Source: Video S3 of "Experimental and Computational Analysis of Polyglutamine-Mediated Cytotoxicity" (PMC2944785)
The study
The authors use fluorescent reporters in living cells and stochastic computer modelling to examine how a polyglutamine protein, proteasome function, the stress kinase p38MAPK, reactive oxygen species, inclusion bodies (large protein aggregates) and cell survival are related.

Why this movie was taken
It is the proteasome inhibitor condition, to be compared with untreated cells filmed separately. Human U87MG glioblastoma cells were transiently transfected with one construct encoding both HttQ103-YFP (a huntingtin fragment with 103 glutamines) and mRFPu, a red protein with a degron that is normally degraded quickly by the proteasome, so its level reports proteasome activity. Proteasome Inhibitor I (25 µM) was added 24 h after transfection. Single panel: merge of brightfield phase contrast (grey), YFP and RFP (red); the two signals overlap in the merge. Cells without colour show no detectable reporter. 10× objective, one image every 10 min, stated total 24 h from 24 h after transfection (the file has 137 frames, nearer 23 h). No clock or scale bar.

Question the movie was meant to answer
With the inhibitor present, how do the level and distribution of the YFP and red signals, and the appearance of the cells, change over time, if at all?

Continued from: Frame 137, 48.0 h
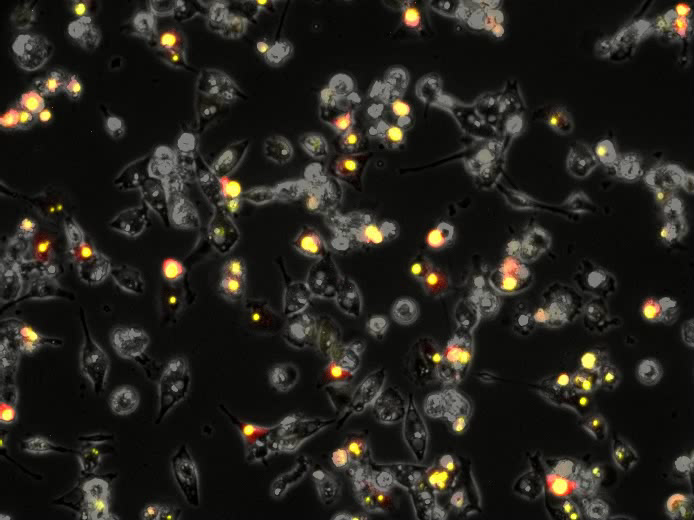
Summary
HttQ103-YFP stays soluble until a rare nucleation event seeds an inclusion, which then captures the remaining soluble protein. At 24.0 h, reporter-expressing U87MG cells were mixed: many diffuse, a few already with inclusions. The first conversion seen came between 24.4 and 24.7 h, and more followed in strong and weak expressors, especially from about 28.6 h. Each collapse usually took tens of minutes, after waits of up to nearly 19 h. By 43.1 h the last conspicuous strong soluble cells had converted, and few candidates remained at 48.0 h. mRFPu mostly stayed spread through the cell body around inclusions, so capture was selective. mRFPu also accumulated: cell bodies with clearly more mRFPu than YFP doubled from about 20 to 40, mostly between 30 and 34.5 h, then levelled off. Some dim cells never showed it.

Cell shape changed alongside aggregation but was not tied to it. Inclusion-bearing cells contracted, and several re-extended. One lost mRFPu by 29.3 h, and a cell without an obvious inclusion lost its reporter by about 37.1 h; both probably ruptured. By 43–48 h many cells, including reporter-free ones, were rounded, clumped or granular.

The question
Largely answered for what changes, less so for why. Diffuse HttQ103 at 24.0 h gives way to compact foci at 31.2 and 36.2 h, and is nearly gone by 43.1–48.0 h; countable foci rise about sixfold. Total YFP cannot be judged, because foci saturate. mRFPu roughly doubles in extent by 34.4 h. This is real accumulation, because its excess over YFP does not jump when a cell converts and it climbs in cells whose HttQ103 is still soluble. Cell appearance worsens, comparing 24.0 with 43.1 and 48.0 h, though some cells remain spread.

In the authors' untreated movie, foci also multiply (about 2.6-fold) and mRFPu-rich bodies also double, but more gradually: most of the mRFPu rise is complete by about 33.5 h here and only by about 44 h there. Untreated cells mostly stay spread to the end. The inhibitor thus seems to hasten accumulation and to cause much of the rounding, though single fields with different starting expression and display scaling make this suggestive.

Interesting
1. Two strongly expressing neighbours converted about 17 h apart (24.5 and 41.6 h), while dim cells converted between. Chance nucleation, known to limit polyglutamine aggregation in other cells (PMC10624427), or hidden differences in chaperones could explain this. I am confident of the timing, not the cause. Test: fit waiting times against calibrated soluble YFP, then vary chaperone levels.

2. mRFPu can rise before any visible inclusion. One dim cell gained about tenfold between 26 and 35.5 h, and the late-converting neighbour about twofold between 34.6 and 41.5 h, each with far less change in YFP. Slowed degradation is likely, from the inhibitor or from soluble HttQ103; the timing is well supported, the cause a guess. Test: track a calibrated ratio of the two reporters in single cells, with a short-glutamine control and with and without inhibitor.

3. Many reporter-free cells became granular, vacuolated or rounded by 36–48 h, unlike most untreated cells. General inhibitor toxicity with ER stress or lysosomal expansion is plausible, though crowding or undetected expression could contribute. Rounding is a poor death marker, since the first converter and others re-extended. I am fairly sure of the change, unsure of its origin. Test: film untransfected cells with and without inhibitor, using ER and lysosome markers, a caspase reporter and a membrane-impermeant dye.

